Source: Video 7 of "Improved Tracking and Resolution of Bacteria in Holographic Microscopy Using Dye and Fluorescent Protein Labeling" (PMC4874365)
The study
The authors use a custom off-axis digital holographic microscope (two 0.7 NA objectives, laser light) to image live bacteria and microalgae in liquid, with and without dyes or a fluorescent protein. Each hologram is reconstructed by computer into amplitude images (equivalent to transmission light microscopy) and phase images at chosen depths.

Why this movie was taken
It shows live Bacillus subtilis (rods about 5 µm long, with multiple flagella) incubated with the porphyrin dye ZnTPP (30 µM, 1 h), washed and placed in motility medium at room temperature. It is the amplitude movie; a companion shows phase. Illumination for this dye was 488 nm. Single grey panel; grey level is reconstructed amplitude, not fluorescence. Cells away from the reconstructed plane appear out of focus, with diffraction rings or fringes. No clock or scale bar is printed; the frame interval is not stated for this movie.

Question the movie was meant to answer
What do ZnTPP-labelled cells look like in amplitude, and what, if anything, do they do over time?

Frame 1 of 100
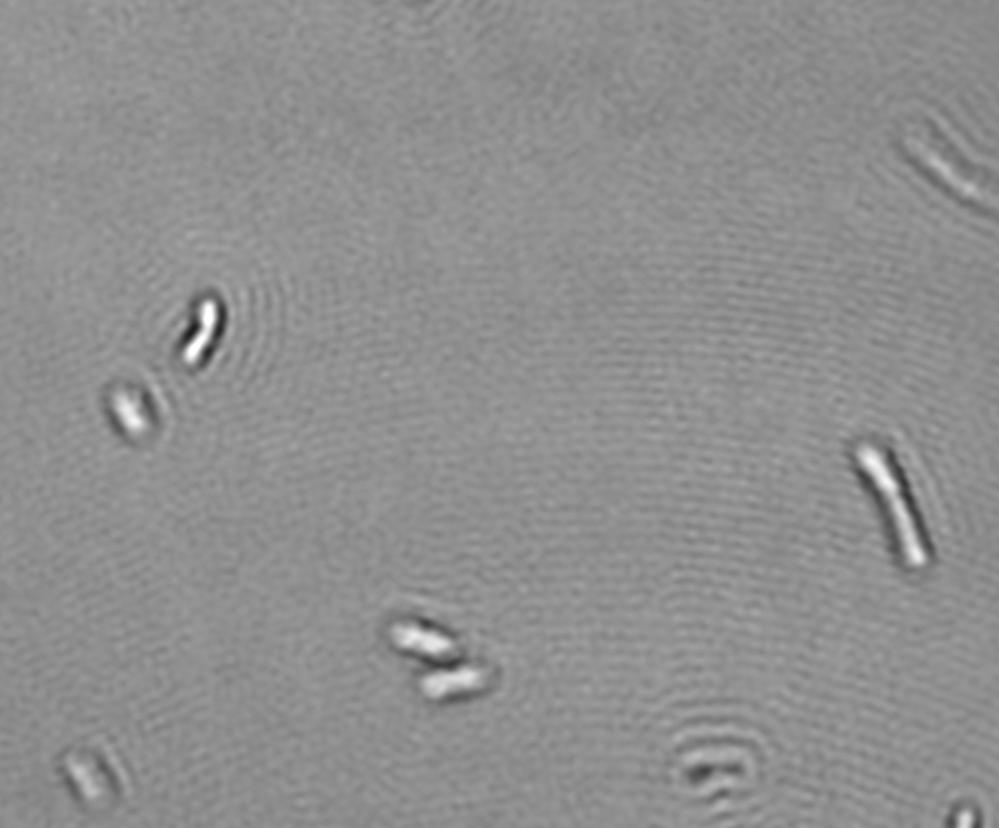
These are live Bacillus subtilis, Gram-positive rods with a thick peptidoglycan wall around a single membrane. Flagella spread over the cell body are turned by motors that draw on the ion gradient across that membrane; when they bundle, the cell swims, and when the bundle loosens, it tumbles. ZnTPP is a hydrophobic porphyrin, so it probably sits in the envelope, though amplitude alone cannot place it. Porphyrins of this kind are known to make singlet oxygen when they absorb light, so the 488 nm laser could also stress the membrane and the motors. The movie therefore tests both how labelled cells look and whether they keep swimming, stall or lose integrity.

At the start the cells look intact: those near focus have smooth, continuous outlines and bright interiors, which dense cytoplasm bending light could produce without any dye. The longest rod bends slightly and changes brightness partway along, so it is possibly two daughters still joined after septation. A shorter cell is kinked, and two short rods lie close together at an angle, either recently separated sisters or neighbours by chance. Fringed, blurred cells lie at other depths, so the population is spread through the liquid. Flagella are not resolved, and one frame cannot show who is swimming.

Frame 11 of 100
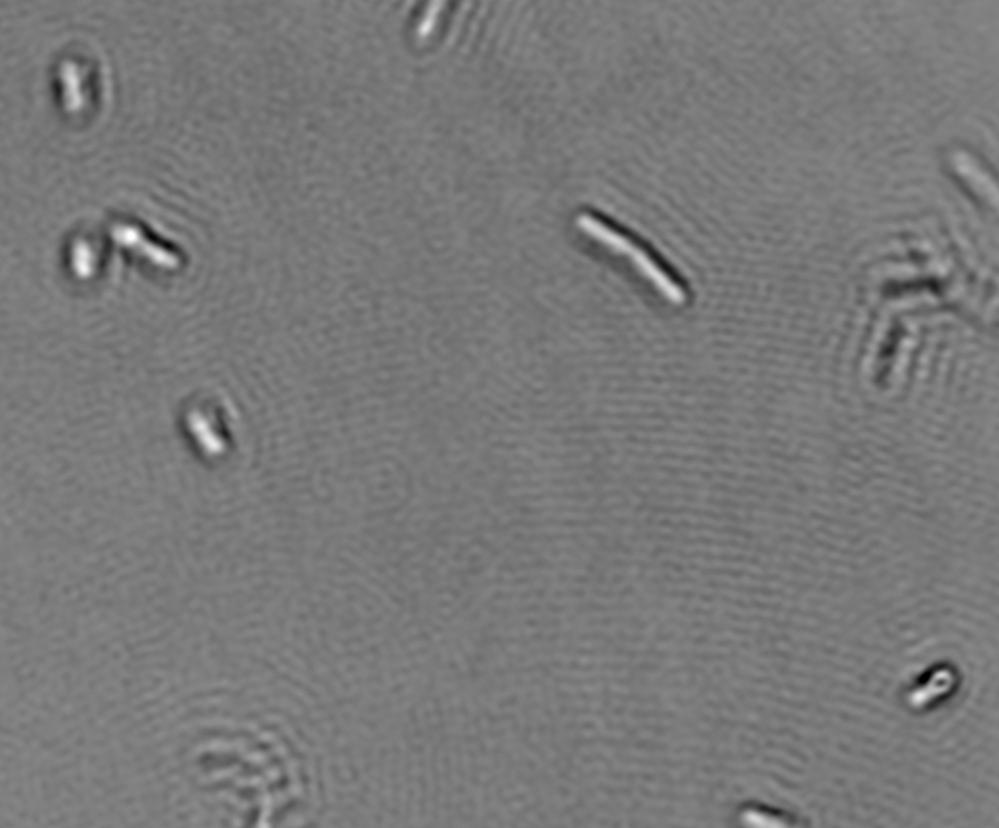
The labelled bacteria are swimming, so most still have an ion gradient and working flagellar motors after ZnTPP loading and this much light. Cells travel along their long axes on different headings, which bulk flow cannot explain. One short rod runs steadily past the kinked cell, about one and a half body lengths per frame, while the two short rods that lay side by side head off in nearly opposite directions. They were therefore not firmly attached, though they could still be sisters.

The long rod advances with one pole leading, and its bend flips from side to side. Probably a bent body is rolling against the counter-rotating flagellar bundle, although flexing at a septum would look similar. Another cell turns end-on, appearing as a ring, then tilts back, showing reorientation in depth. The kinked cell swings its axis round while advancing only a little over its own length, so it may be poorly propelled or between runs. Cells that can be followed keep intact outlines, with no sign of lysis.

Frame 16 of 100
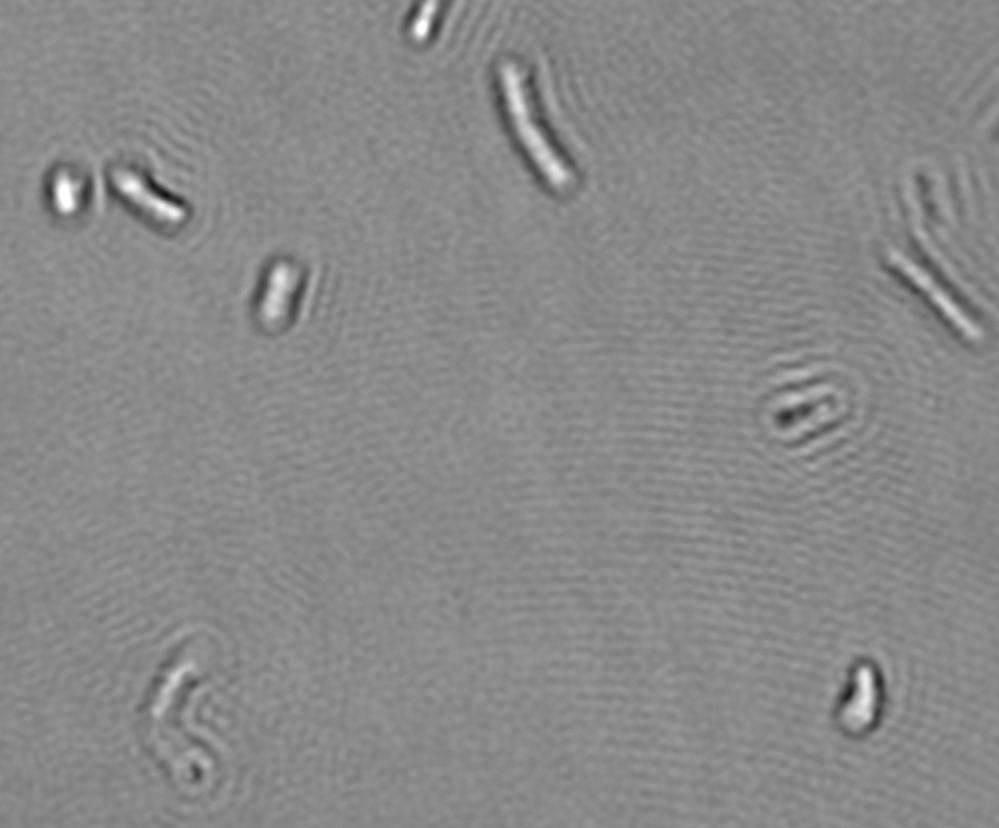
Most of the labelled cells keep swimming, but at very different speeds, which points to differences in propulsion from cell to cell rather than uniform dye or light damage. The short rod below the kinked cell covers about two body lengths while its axis swings steadily round, a curved run rather than an abrupt tumble. Drag from a nearby surface or an off-axis flagellar bundle could both cause this. The long rod advances with the same pole leading, still wobbling and flexing. Another rod swims straight out of view along its axis.

The kinked cell hardly turns now and slips sideways in the same direction as its short neighbour, moving less than a body length. The gap between the two steadily widens, so towing is unlikely, and one cell cut off by the field edge nearest the long rod stays almost still, so a general flow does not explain the shift either. Weak, oblique thrust from each cell is probable. The edge cell may be stalled or stuck. The overlapping, defocused cells separate as one moves off, and no cell visibly bursts.

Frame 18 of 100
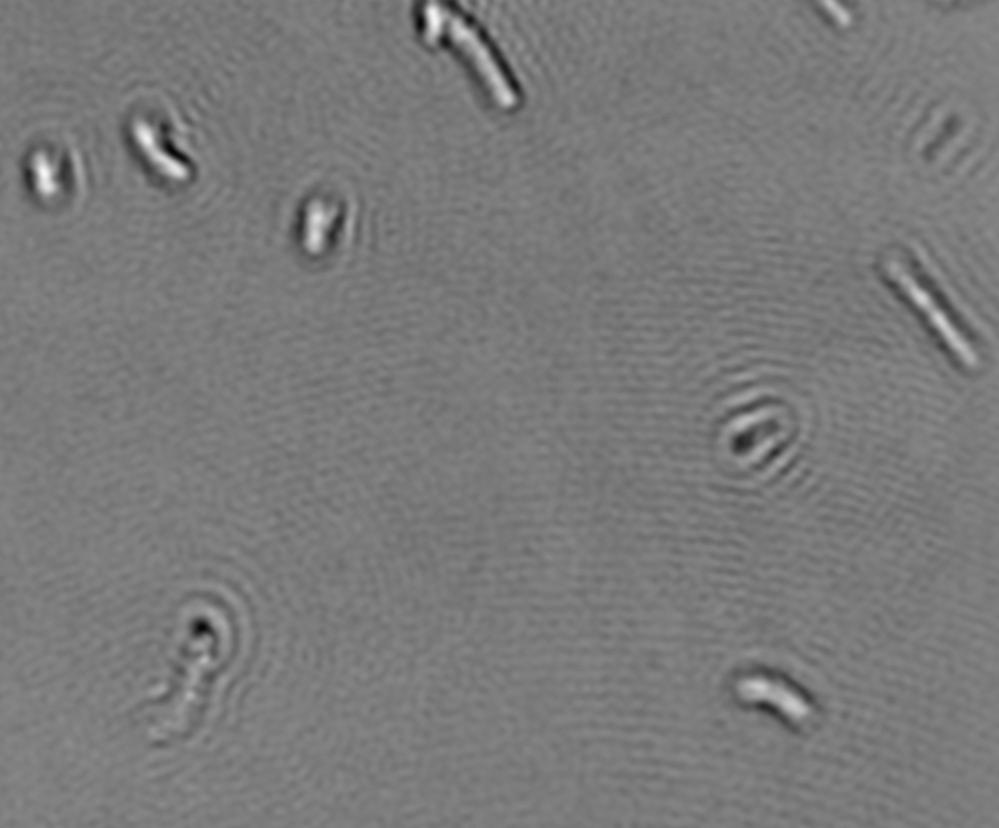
The labelled bacteria are still propelling and reorienting themselves in three dimensions. The clearest case is a cell that first looks like an upright teardrop, then stands end-on as a ring, and then lies flat as a curved rod, moving about a body length in all. Its axis turns too fast and too far for drift. A tumble, or a bent body wobbling as its flagella turn, would explain it.

The long rod straightens and then bends the opposite way while the same pole leads, which again favours rolling over a fixed bend. That pole now meets or overlaps the nearly still cell at the field edge, but contact cannot be confirmed.

The short rod beyond the kinked cell now follows a nearly straight path, its body swinging about it, so wobble fits better than continued circling. The kinked cell turns and pulls further from its neighbour, so each moves independently. A straight rod on the opposite side barely moves, keeping propulsion uneven across the population. No cell visibly lyses.

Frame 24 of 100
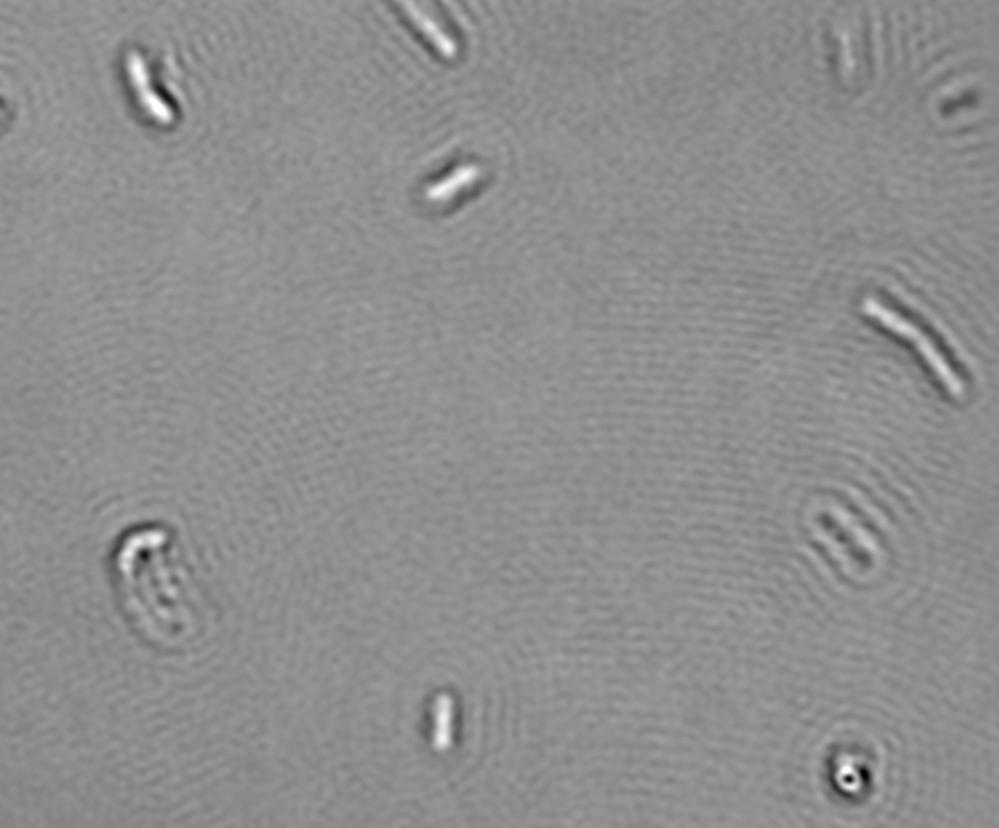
The labelled bacteria still swim, now with motions that separate wobble from tumbling. The curved rod that earlier passed from end-on to flat keeps turning while it travels, and stands end-on again. That repeat makes a wobbling, bent body, turning against its rotating flagella, more likely than a single tumble. The short rod near the kinked cell leaves its straight path and arcs round, speeding up slightly as it turns, probably because of a nearby surface or off-axis thrust.

A straight short rod enters and covers about one body length in a frame along its axis, so strong propulsion persists in at least some cells. The slow straight rod now shows a bend at mid-length. It may have rolled a fixed bend into view, or be two daughters hinged at a septum.

The long rod slides past the nearly still edge cell and leaves, so the two were not stuck together. As it passes, the edge cell's visible part swings by more than 40 degrees almost in place, so a passive cell was probably nudged, or swept round by the swimmer's flow. No cell visibly lyses, and cells fading from focus are probably changing depth.

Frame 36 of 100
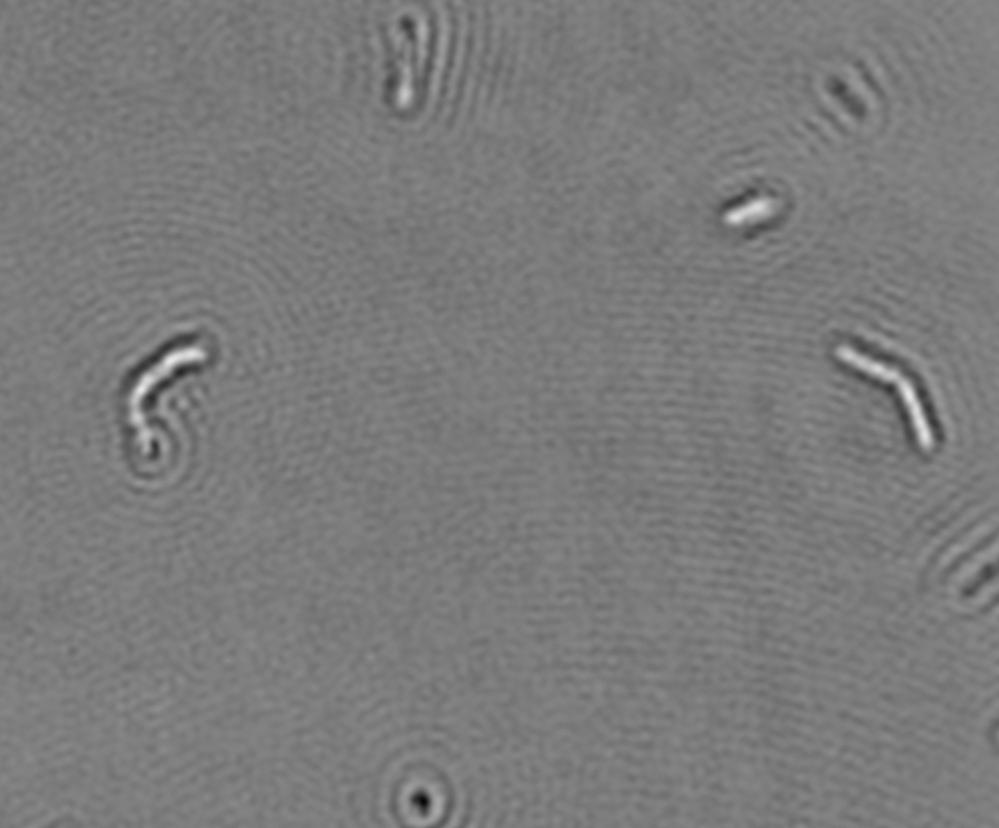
The labelled bacteria are still swimming, and body rolling and a real change of heading can now be told apart. The long curved cell cycles through its bent, S-shaped and defocused views and regains nearly the same view about ten frames later, while advancing roughly a body length; its axis swings by about 65 degrees each way. That fits wobble, in which a bent body counter-rotates against turning flagella. Several frames are exact repeats, so the cycle spans only about seven images, and a faster roll could be undersampled. A short rod crosses about five body lengths with its axis swinging both ways, as thrust from an off-axis bundle would produce.

Another short rod slows, stands end-on, then heads back roughly the way it came at a different depth. This is the best tumble candidate so far, although a surface encounter could also turn it.

The slow hinged rod partly straightens, then bends more sharply on the same side, from about 15 to 42 degrees, with a faint break at the bend. Its tips do not come closer together, as folding in the focal plane would require. A stiff bent cell, or a stiffly joined pair, rolling into view fits better than a flexible septum. No cell visibly lyses.

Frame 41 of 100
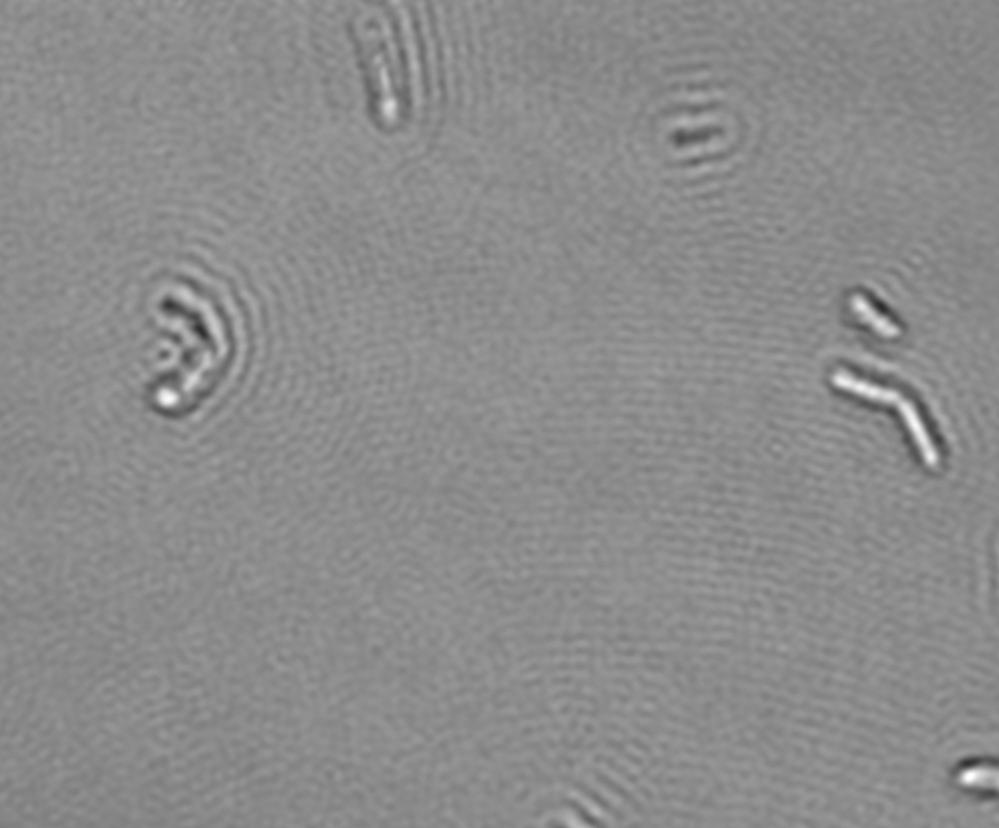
The labelled bacteria are still swimming, and some runs now bend without a tumble. The short rod that ends beside the hinged cell travels more than two body lengths while its axis turns steadily with its path. A defocused rod, at another depth, swings the opposite way. Near surfaces, counter-rotation of body and flagella is known to curve runs, with opposite senses at facing walls; these two could lie near opposite walls, but off-axis bundles could do the same.

The long curved cell tips one pole steeply out of plane, then bows the opposite way by this frame. That near-mirror view comes about half of the roughly ten-frame cycle noted earlier, supporting body roll.

The hinged cell only drifts sideways and keeps nearly the same angle, so the joint is not visibly flexing now. This weakens, but does not exclude, a floppy septum. A cell seen end-on near the field edge lies over and swims off. No cell visibly lyses.

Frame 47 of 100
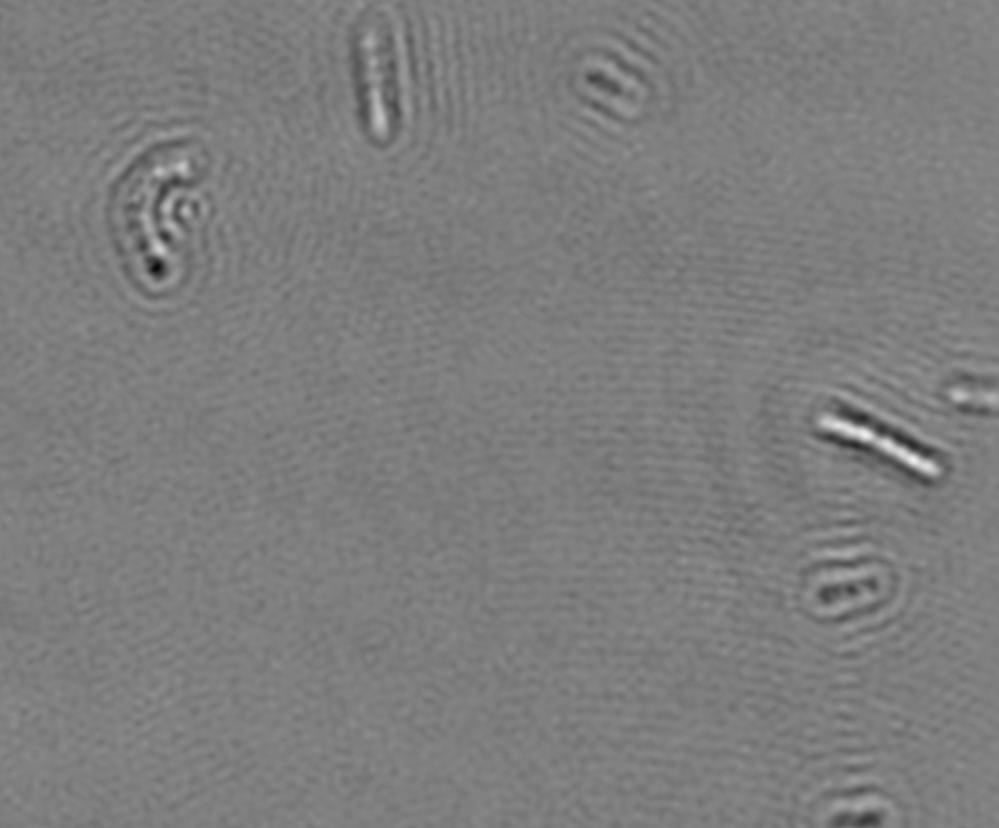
The labelled bacteria keep swimming and rolling, and the hinged rod again looks like a rigid bent cell, or a stiffly joined pair, rather than two daughters on a floppy septum. Its two halves go from a bend of about 40 degrees to nearly in line, yet the tip-to-tip distance falls slightly, whereas a hinge opening within the focal plane should lengthen it by about 6 percent. That fits a fixed bend rolling or tilting out of view. The faint mid-length break remains, so a septum is still possible.

The long curved cell goes from bowed one way, through an S shape, to bowed the other while advancing about a body length. This again matches half of its roughly ten-frame roll.

The hinged rod's short neighbour swims past it on a curved run toward the field edge. A defocused newcomer swings its axis sharply within a few frames while moving one to two body lengths; tumbling or wobble could explain that. No cell visibly lyses.

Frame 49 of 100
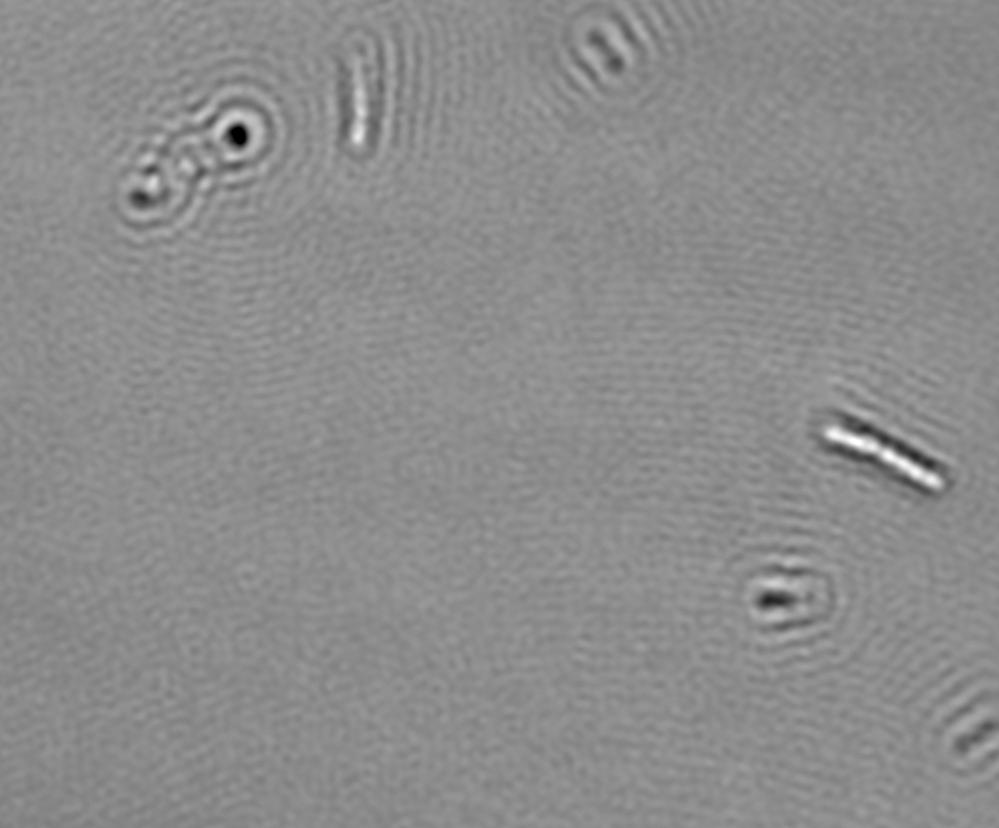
The labelled bacteria are still swimming, and the long curved cell now looks bent in three dimensions rather than as a flat bow. One pole gives the compact dark spot of a steeply tilted end while the body is bowed. The cell then passes through an S shape, and a frame later the opposite pole gives the strongest spot, with the cell having advanced about half a body length. A twisted body rolling against its flagella would tip the poles in turn, although seesaw wobble or a change of depth could contribute.

The short rod entering at the bottom edge covers about two body lengths, its axis turning progressively with its path. That is a curved run rather than a tumble. The defocused newcomer near the hinged rod, whose axis had swung so sharply, now holds it nearly steady and moves about one body length. A tumble followed by a short run would look like this, and so would one swing of a wobble.

A defocused rod farther off keeps turning the same way over successive frames while moving little, which fits a slow curved swim. The hinged rod only drifts, with nearly constant length. No cell visibly lyses.

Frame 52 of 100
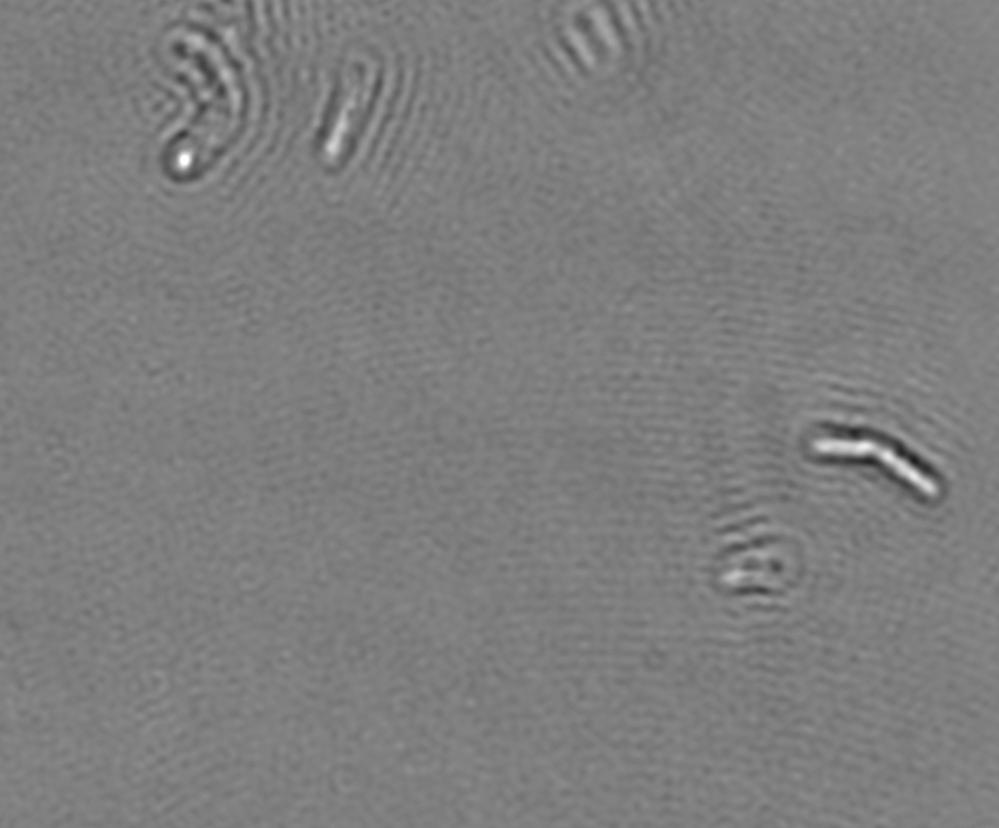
The labelled bacteria are still swimming, and the long curved cell completes another swing of its wobble. Its body axis turns by a large angle in three frames while the cell advances about half a body length with the same pole in front. A swing of similar size came at the same stage of each earlier cycle, and each time the axis swung back while the cell kept its course. This is therefore probably precession rather than a new heading or a tumble; simulated *B. subtilis*-like cells precess this way when the bundle is inclined to the body (PMC7940165). The strong spot of a tilted end passes from the leading pole to the trailing one and reverses contrast, as expected if a body bent in three dimensions points its trailing pole through the focal plane.

The hinged rod bends again on the same side, from about 10 to 32 degrees, without its tips coming closer. A fixed bend rocking back into view still fits best.

The short rod beside it swings one way and back while progressing, which is wobble rather than a new heading. Another has swum out of the field. No cell visibly lyses.

